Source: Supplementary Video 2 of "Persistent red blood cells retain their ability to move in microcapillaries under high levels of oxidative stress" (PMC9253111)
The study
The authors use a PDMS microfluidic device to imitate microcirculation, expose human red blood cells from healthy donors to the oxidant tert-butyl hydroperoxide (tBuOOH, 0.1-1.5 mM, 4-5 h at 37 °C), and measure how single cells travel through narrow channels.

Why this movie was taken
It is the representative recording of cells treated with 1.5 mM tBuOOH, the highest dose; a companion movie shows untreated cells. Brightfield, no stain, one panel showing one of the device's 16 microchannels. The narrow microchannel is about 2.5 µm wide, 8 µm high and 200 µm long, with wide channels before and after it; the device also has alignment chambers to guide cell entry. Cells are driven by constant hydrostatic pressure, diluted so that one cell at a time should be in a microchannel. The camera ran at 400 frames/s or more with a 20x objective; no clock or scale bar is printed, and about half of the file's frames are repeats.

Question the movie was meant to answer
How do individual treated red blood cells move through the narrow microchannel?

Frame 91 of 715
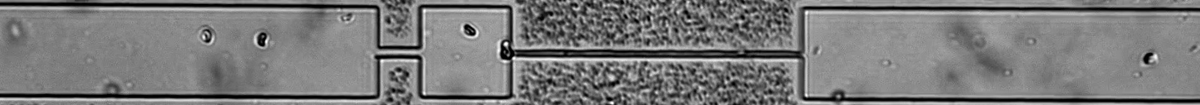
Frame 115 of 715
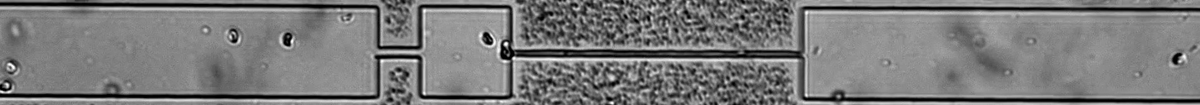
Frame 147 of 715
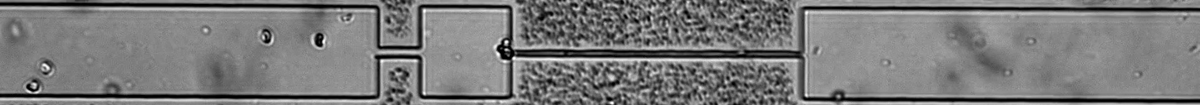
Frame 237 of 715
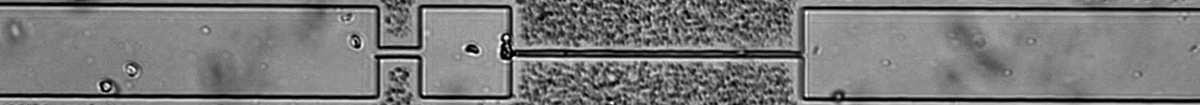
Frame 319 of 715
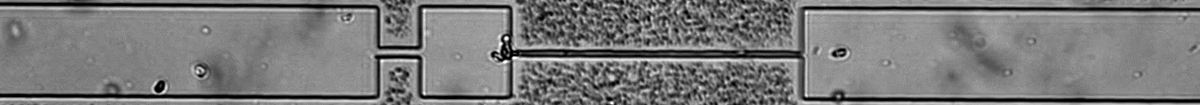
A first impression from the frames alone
Landing site on the cluster, not only cell condition, separates the delayed cell from the prompt ones. Frames: the only delayed newcomer comes from one side of the chamber and lands on the cluster's upstream face toward that side (62-147). All four prompt cells enter around the opposite flank. Two of those start slightly on the delayed cell's side of the midline and still curve across to the open flank (205-266 and 266-327). Inference: the residents cover the mouth asymmetrically, so the leak runs mainly past one flank, and a cell landing elsewhere must push in between the residents. The third-of-a-second delay may therefore reflect geometry rather than a stiffer cell, which confounds reading entry time as damage. With one delayed and four prompt cells this is suggestive only.

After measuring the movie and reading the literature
Where a cell lands may set its delay
In one movie, the 1 of 5 arriving oxidant-treated red cells that struck the front of a small cell pile at a channel mouth waited about a third of a second, while the 4 that went round the pile's other side entered within milliseconds; whether the landing place or the cell itself caused the wait was not tested.

What is untested comes first. No second cell lands on the pile's face, no cell arrives from above after the delayed one leaves, there are no tracers, and no cell's stiffness or stickiness was measured. The cause of the delay therefore cannot be settled here.

What is seen is clear. A small pile of cells sits at the mouth of a narrow channel from first frame to last. Five treated cells arrive. The 1 of 5 that lands on the pile's upstream face waits about 256 file frames, roughly a third of a second. The 4 of 5 that go round the lower edge enter in 8-12 file frames, and 2 of them overtake the waiting cell. The pile then returns to its starting image.

Some measurements favour geometry. Once released, the delayed cell crossed the channel in 16 file frames, against 14 and 16 for the two prompts that ran after it. The two that ran while it was lodged took 20 and 24, when upstream flow was lower. Coming from the upper side is harmless at an open mouth: 4 of 4 clean untreated upper arrivals went straight in.

Others do not. The delayed cell turned early towards the midline (0.56 of its peak offset left at 22 px, against 0.73-0.78), which suggests a leak on the far flank, but a pile that merely protrudes upstream would do the same. The two lower arrivals turned late (0.99 and 0.95), but untreated lower tracks scatter from 0.76 to 0.91 and are not well matched. A flow-model fit failed its control. The two prompts that curved across the midline did so while the delayed cell covered the upper face, so the first reader's argument from them does not hold. The delayed cell was slightly the largest by area (304 against 278-295 px), and held a tongue in the mouth for about 180 file frames, which stickiness or slow deformation could explain. A 1-against-4 split would fall this way by chance 1 time in 5.

I put geometry alone at 45%, a stickier or less deformable cell at 35%, and both at 20%. The paper counts such waits as occlusions (76% at 1.5 mM) and explains slow passage by swelling, stiffness and adhesion; its t1 mark lies just upstream of the mouth, so waits may enter its velocities, though exclusions are unknown. It does not discuss landing place. Leaky clogs and bypass are known. What remains is a single-event caution: separate open mouths from mouths with residents, and record the landing side, before reading a wait as damage.

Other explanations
1. The delayed cell was stickier or slower to deform on entry (about 0.35). For: the treatment raises average stiffness and adhesion; its tongue lay in the mouth from about f205 to f383, far longer than any prompt cell needed; its area was slightly the largest of five. Against: ordinary channel transit. Not excluded.
2. Both: the landing place lengthened cell-cell contact and adhesion did the holding (about 0.20). For: a resident was pushed aside and came back. Against: no force or adhesion reading exists. Not excluded.
3. Coincidence: if each of the five were equally likely to be the slow one, the single face-landing cell would match with chance 1 in 5.
4. Artefact from repeats, drift or splicing: rejected; cluster image and background mean are stable.
5. A resident left and the newcomer replaced it: unlikely, as the cluster before and after is indistinguishable; an identical swap is not formally excluded.

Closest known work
Nearest opened: PMC9253111 (source): same movie, occlusions counted by waiting time. Left as new: within one movie, the wait sorts by landing place on a resident pile (1 against 4), and the delayed cell then has ordinary channel transit.
PMC8700079 (same group, passages read): same kind of assay; occlusion and slow cells linked to width, wall roughness and oxidant; no interaction between cells at a blocked mouth.
PMC9452903 (OcclusionChip, passages read): side passageways carry red cells round obstructed arrays; a designed network bypass, not a leak round a pile at one mouth.
PMC9803713 (passages read): clogs of rigid particles stay permeable depending on packing; same principle, but no soft cells entering past one side.
PMC11047832 (passages read): treats clogging as a design problem for transit-time assays; no landing-site effect.
PMC6190329, PMC8113687 and PMC4916426: search openings only. No exact match in 7 searches of the openly licensed literature, which is not all of it.

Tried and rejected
An ideal-flow model to locate the effective sink (a first version, a check, gave no output): treated tracks fitted well below the mouth, but untreated tracks were also biased, by up to +21 px, so it was discarded.
Using the two midline-crossing prompts as proof of a resident-set leak: rejected, because the delayed cell was lodged at the time.
Reading the 20 and 24 frame transits of the first two prompts as cell damage: rejected as unsupported, because upstream flow was reduced at the same time.
An earlier wording that the comparison of approach paths shows a leak before landing: withdrawn, because protrusion of the pile could give the same early turn.

